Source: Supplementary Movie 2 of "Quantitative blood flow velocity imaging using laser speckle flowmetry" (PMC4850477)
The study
The authors use a modified handheld microcirculation imager that alternates sidestream dark field (SDF) video with laser speckle contrast imaging of the same vessels, and test how speckle decorrelation time (τc) relates to blood flow velocity.

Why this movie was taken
It shows the analysis steps for one area of the chorioallantoic membrane of an untreated chick embryo (embryonic day 9, grown ex ovo). Top left: SDF video in green light, which red blood cells absorb more than tissue; the printed velocities appear to be red-cell-tracking references (1 µm/ms = 1 mm/s). Bottom left: speckle contrast K (white 1, black 0) calculated from HeNe laser images (632.8 nm); the printed T is camera exposure time, not a clock. Motion during the exposure blurs speckle and lowers K. Bottom right: offset-corrected 1/τc map (ms⁻¹) from the multi-exposure data. Top right: velocity map (µm/ms), with selected vessels masked in. White arrows give the processing order. Scale bars 100 µm; frame interval not stated.

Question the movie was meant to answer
How do the speckle images change with exposure time, and how do the derived maps compare with the flow seen in the SDF video?

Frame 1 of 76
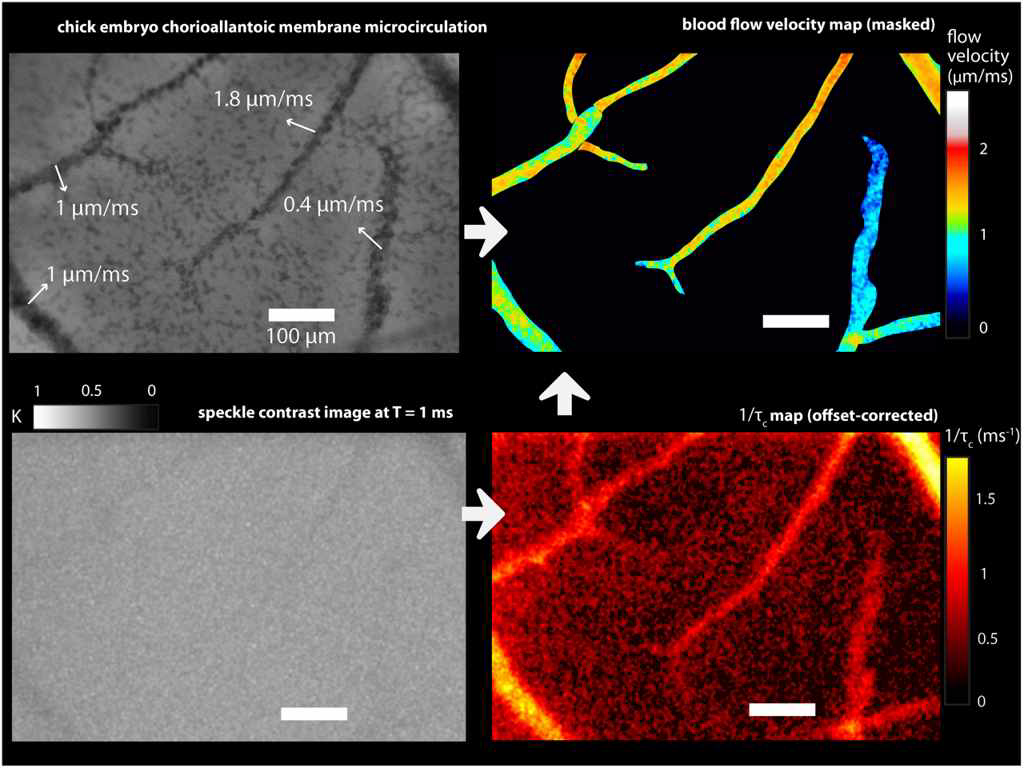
The chorioallantoic membrane is the chick embryo's breathing surface: the heart drives blood through its arterioles into a flat capillary plexus, where red cells exchange gas, and venules carry them back. Haemoglobin absorbs the green SDF light, so packed red cells outline the larger vessels, while separate dark specks between them are single cells or small groups threading the plexus. One frame cannot show flow direction, but form gives a hint. The 0.4 µm/ms vessel is wide with a serrated edge, and its dense column begins abruptly beside a blurred, deeper vessel; in this membrane terminal arterioles have widened, sawtooth ends and arteries lie beneath veins [PMC6303259]. It is therefore probably a terminal arteriole, while the smoother 1.8 µm/ms vessel, which forks among the specks, may be a venule draining them.

The experiment asks how well this red-cell motion can be read from laser speckle. At T = 1 ms, cells travel only about 0.4–1.8 µm, so speckle stays nearly unblurred and K is almost uniform, dipping faintly at the large corner vessels and along the central one.

The finished 1/τc map already reveals the perfused network, but not velocity alone: the large lower-left vessel decorrelates faster than the central one despite slower cells (1 versus 1.8 µm/ms), probably because light scatters off more moving cells in a thicker blood column. The velocity map reverses that ranking, in line with tracking.

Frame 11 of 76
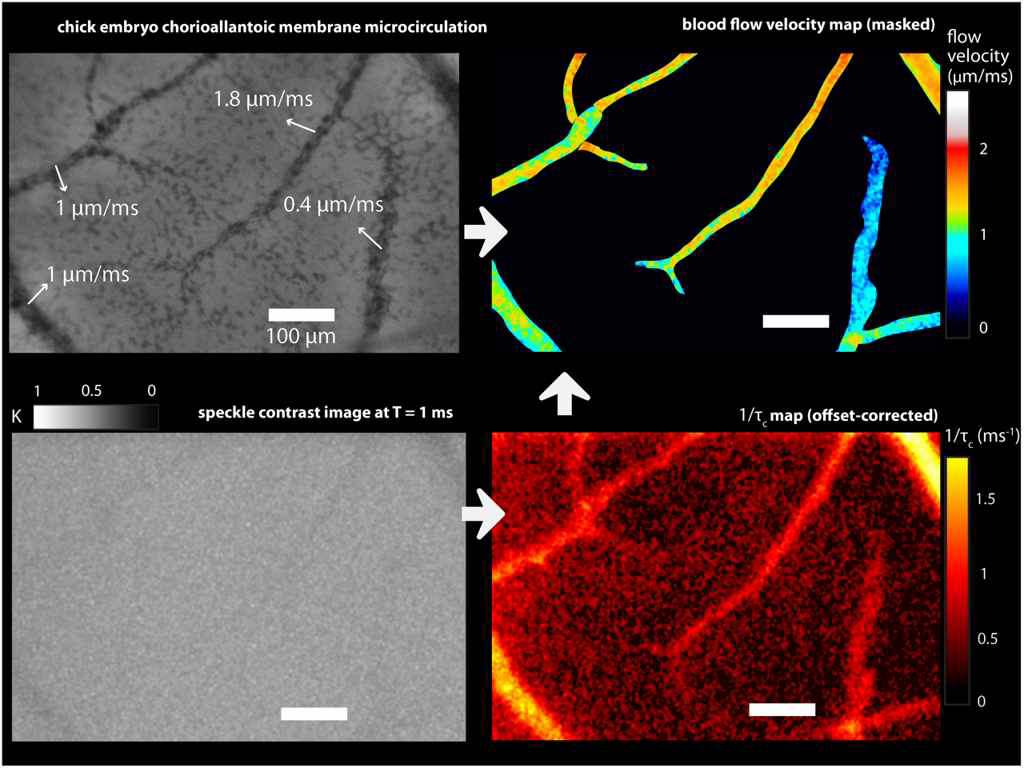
Red cells stream through a vessel network whose layout stays fixed, and their steps between frames now show which way blood goes. In the central vessel, clusters of cells advance about 30 µm per frame away from the fork, so it drains the plexus and is a venule. In the 0.4 µm/ms vessel, cells move only about 6 µm per frame on average, from its junction toward the mesh at its head, so it supplies the plexus and is an arteriole. The left stem also brings blood in, and its thin branch and side branch carry cells onward from the junction. Flow through the large corner vessels is too blurred to read.

Steps in the left stem and slow arteriole are largest at the start and shrink over the next few frames, so flow is not constant; a heartbeat is the likely reason. Vessel calibres do not visibly change.

Red cells are shared unevenly. The mesh at the arteriole's head becomes more clearly outlined as cells leave the arteriole into it, and the central venule alternates between a dense column and a looser string.

Exposure is still T = 1 ms. The K panel repeats down to its fine grain and both maps are static, so they are stills that cannot follow these changes.

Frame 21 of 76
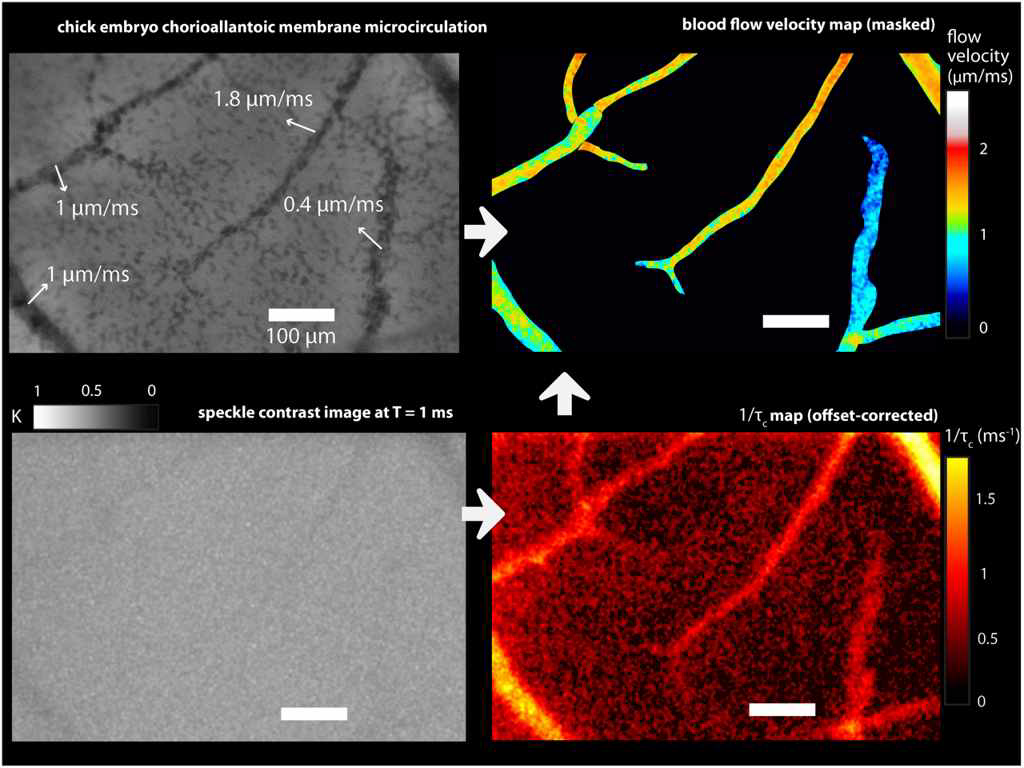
The heart's pulse probably reaches all the way into the capillaries: red cells in both the plexus and its feeding branches slow toward about frame 17, then quicken again by frames 20–21. Vessel courses and calibres hold, so it is cell speed that varies, not the size of the channels.

Filling varies too. The left side branch is packed most densely near frame 16, then thins somewhat, and the thin branch above the junction, a fairly continuous file of cells earlier, holds only a few at frames 20–21. The mesh fed by the 0.4 µm/ms arteriole stays well outlined. At the central venule's fork, one limb carries a sparse file while the other still delivers cells. This unequal filling probably reflects how red cells and plasma divide where the arterioles branch, not closure; a channel carrying mostly plasma is nearly invisible in green light, though still open.

The plexus cells are spread as a broad field between supplying and draining vessels, as expected for the membrane's sheet-like exchange bed. The thin branch remains in both derived maps, which summarise separate laser exposures. T is still 1 ms.

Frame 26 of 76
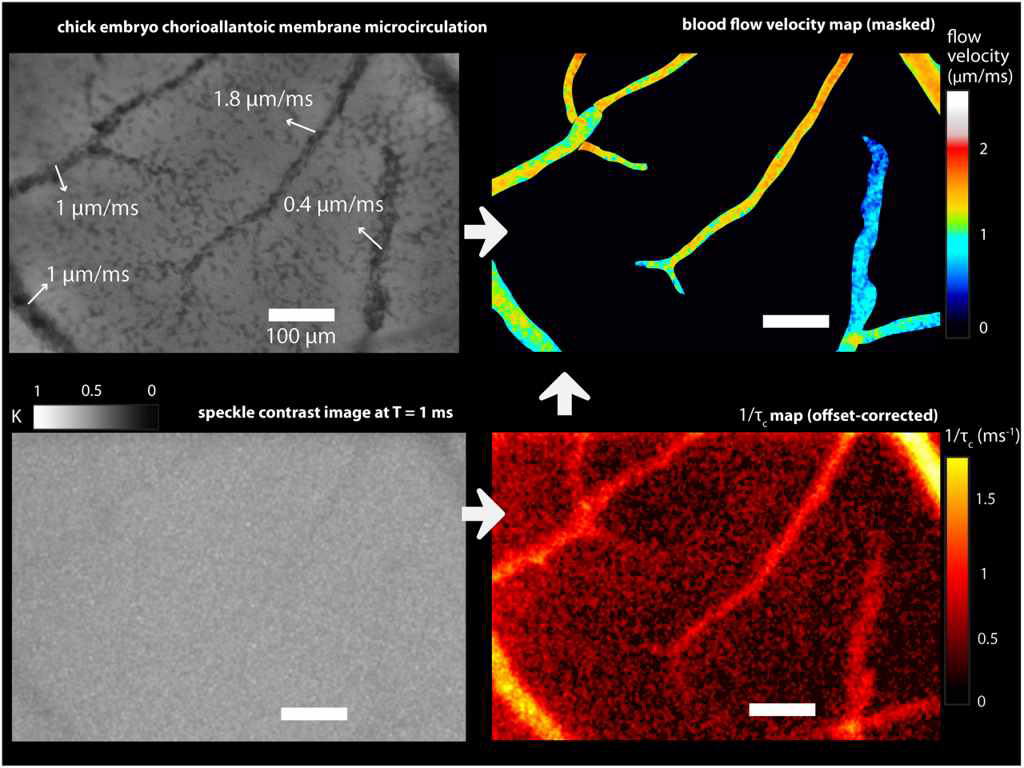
Red cells become scarce in the mesh at the slow arteriole's head, although its column stays packed, and the thin branch above the left junction remains sparsely filled. Cell speed in the plexus falls again over the interval, so fewer cells are entering these paths during the slower part of the pulse, but their emptiness could equally come from chance sharing of plasma at the branch points. Channel courses and calibres hold, which argues against closure. The side branch at the left junction still carries a nearly continuous file into the plexus, and the central venule's column has become more even near its fork.

The slow arteriole's dense column has a blunt end just before the junction with its blurred neighbour. It has looked much the same throughout, with a fainter, out-of-focus stretch continuing past it, and cells move from this end toward the head. It is therefore probably where the arteriole rises toward the focal plane from a deeper supply, as arteries here lie beneath the veins [PMC6303259], and not a passing cell-poor segment.

T remains 1 ms, and the K panel and both maps are unchanging stills, so this redistribution is visible only in the haemoglobin contrast.

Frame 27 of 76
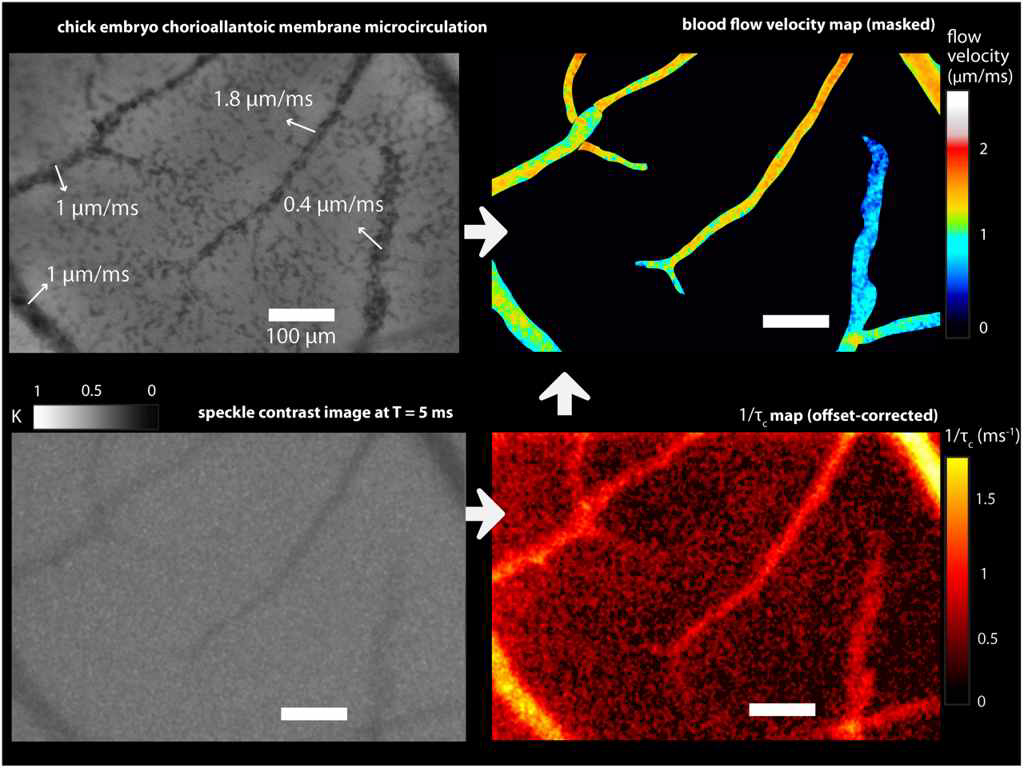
The circulation itself has not visibly changed. What is new is a longer window on its motion: exposure steps from T = 1 to 5 ms, so tracked cells now travel about 2–9 µm within one exposure, enough to blur speckle and bring the perfused vessels out as low-K bands. K in the top corner vessel falls from about 0.54 to 0.31, and in the central venule from about 0.60 to 0.41; the left junction stands out more weakly, and the 0.4 µm/ms arteriole only as a faint, broad band that fades toward its head. This order broadly matches the static 1/τc map, as expected if fast or thick blood columns decorrelate light most.

K also falls across the tissue between vessels, from about 0.62 to 0.45. Red cells threading the plexus probably contribute, along with small whole-tissue movements, so lower K alone does not identify a vessel.

In the green-light view, the mesh at the slow arteriole's head is still poorly marked by cells while the arteriole behind it stays packed, so the gap lies in how cells enter these side paths, not in the supply reaching them.

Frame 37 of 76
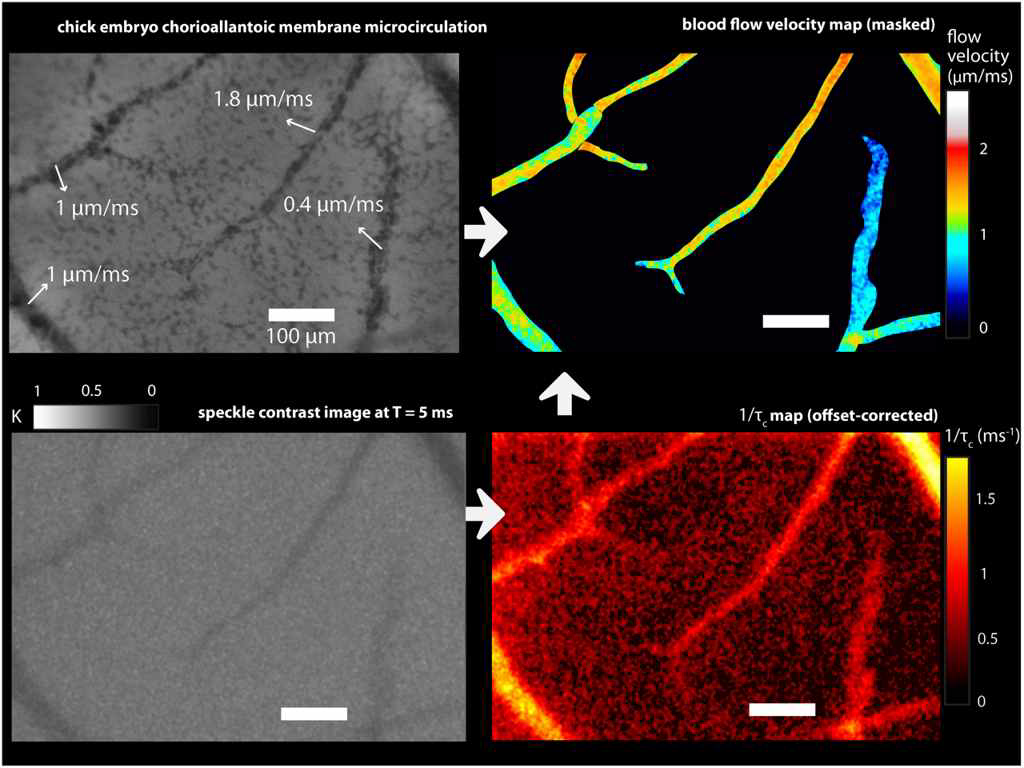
Red cells flow out of the slow arteriole and refill the fine mesh at its head: the mesh is nearly empty at the start of the interval, fills from about frame 31, and remains outlined by several narrow files of cells. The refilling begins as plexus cells speed up in another pulse, near frame 31, but persists when they slow again toward frame 37, so it probably reflects a richer batch of cells arriving and not speed alone. These paths stayed open while they looked empty.

The velocity map gives about 0.8 µm/ms near the arteriole's junction and 0.6 at its head. A supply vessel that gives blood to channels along both sides would slow in this way, and plexus cells on either side do move away from it. Weaker scattering near the head could contribute.

Elsewhere, the central venule's column near its fork fills almost continuously, then loosens again, while the left side branch thins to a broken file of cells, its sparsest so far. Vessel courses and calibres hold.

The 5 ms K panel and both maps are stills, so they cannot show this redistribution; the maps also miss most of the mesh.

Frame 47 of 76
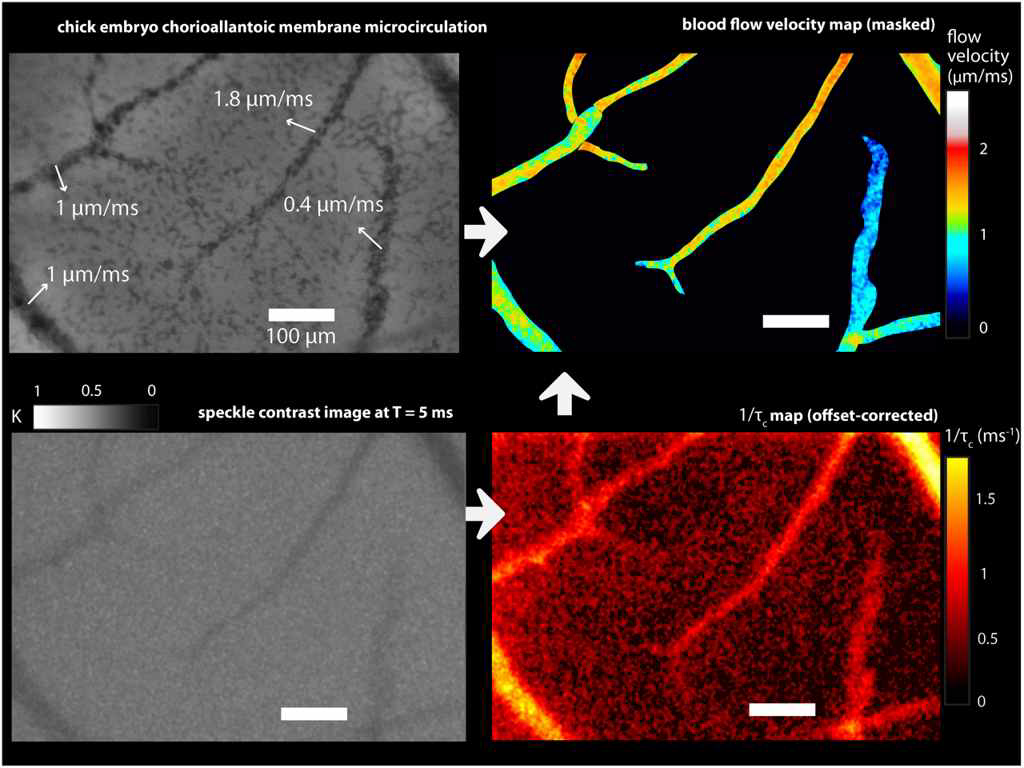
The left arteriole now sends more red cells into its side branch and so into the plexus: the branch goes from a broken file to a dense, nearly continuous one over the later part of the interval, and cells in it keep stepping away from the junction. With vessel courses and calibres unchanged, this is probably a temporary shift in how red cells are shared at the junction, not dilation. The plexus again moves faster near frame 41 and slows toward frame 47, while the branch keeps filling, so its cell content does not simply follow speed.

The dark, persistent spot at the junction may be a short vessel running toward the viewer, where stacked cells absorb more light; similar spots along arterioles of this membrane have been described as vertical side channels [PMC6303259].

Elsewhere, the central venule's column near its fork fills and thins again, and the base of the slow arteriole refills after a brief sparse spell.

In the static velocity map the widened junction, about 1.2 µm/ms, lies close to its stem and branches, so the map does not show a clear slowing there. Exposure stays at 5 ms and the K panel is one still.

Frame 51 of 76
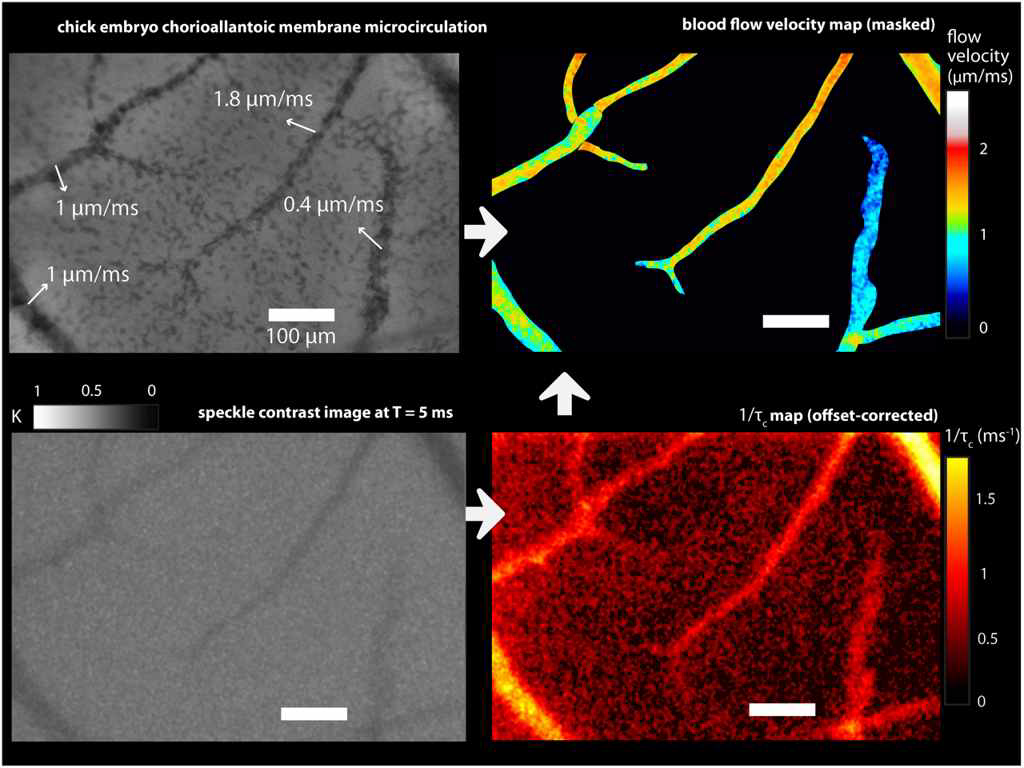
Red cells collect in the central venule's fork: a dense cluster now fills the limb turning out of the plexus and marks the point where the limbs join, while the column just beyond the fork is briefly thin. Because flow here runs from the limbs into the venule, this is a packet of cells arriving from the exchange bed, not one being delivered to it. The match with the forked end of the velocity map shows that the fork is a real perfused path, even when plasma gaps hide it in green light.

Winding files of cells reach from the slow arteriole's head almost to the central venule. Cells in this bridging mesh move away from the arteriole and toward the venule, about 5 µm per frame, so some capillary routes probably link the two over a short distance. Crossings at different depths remain possible for individual files.

At the left junction, both the side branch and the thin branch above it carry cells into the plexus. Plexus speed is rising again after its slow spell near frame 47.

Vessel courses and calibres hold. At T = 5 ms, the K panel and both maps are stills.

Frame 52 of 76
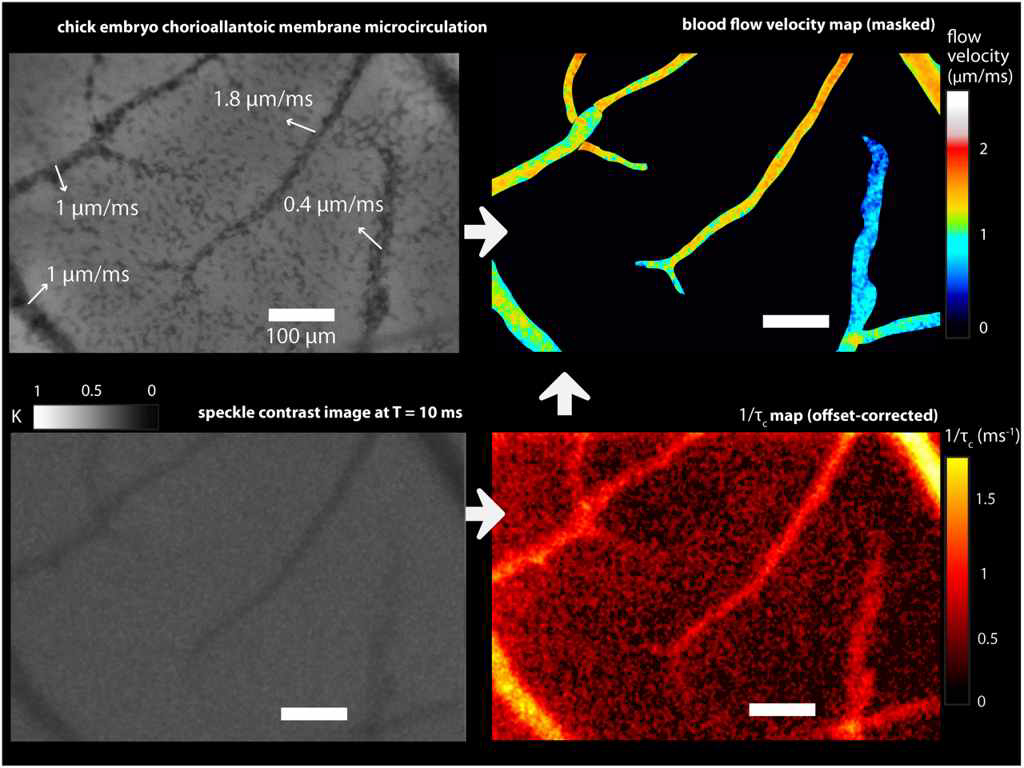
The circulation keeps the same vessel courses and calibres, and what changes is how much of its motion each exposure collects. At T = 10 ms, tracked cells travel about 4–18 µm per exposure, so the fastest probably move more than a cell length. K falls again in vessels and surrounding tissue alike. The left junction and its branch toward the upper edge are now clearer, the thin branch above it is just detectable, and the central venule can be followed nearly to its fork. The 0.4 µm/ms arteriole remains a faint, broad band.

Tissue K drops from about 0.45 to 0.31, as slower decorrelation is captured by the longer exposure, probably from plexus red cells plus small tissue movements. The central venule falls by the same amount, so its gap from tissue stays near 0.04, and the top corner vessel falls less, by about 0.11. Fast vessels have already decorrelated several times over and have less K left to lose. That is why the curve across exposures, not one image, is needed for τc.

The packet of cells at the fork has moved into the central venule, whose column is now continuous from the fork onward.

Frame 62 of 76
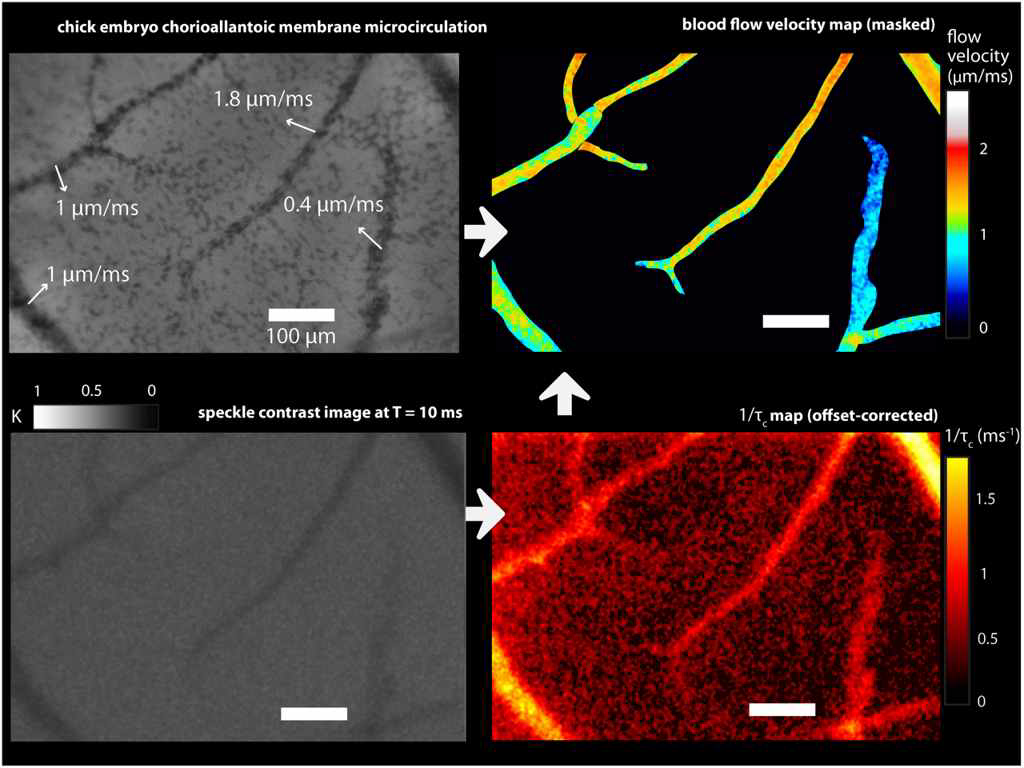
Red cells leave the plexus in an uneven stream. The central venule's column breaks into small clumps and gaps near its fork; cells mark both limbs midway through the interval, then thin there again, although the column farther along, away from the fork, remains well filled. The limbs feed this vessel, so the clumps probably record unequal numbers of cells arriving from different capillary paths. Such spacing alters how many red cells a channel carries for gas exchange even if velocity stays the same, so a velocity map alone does not measure red-cell supply.

Velocity is not constant either: plexus cells slow toward about frame 59 and quicken by frames 61–62, about ten frames after the previous fast spell, as expected if each cycle is a heartbeat.

The slow arteriole stays packed, with its head mesh still marked, and the left side branch still leads into the plexus as a broken file. Courses and calibres show no sustained change.

At T = 10 ms the K panel is again one still, so the movie cannot test whether speckle would register these fluctuations or the pulse.

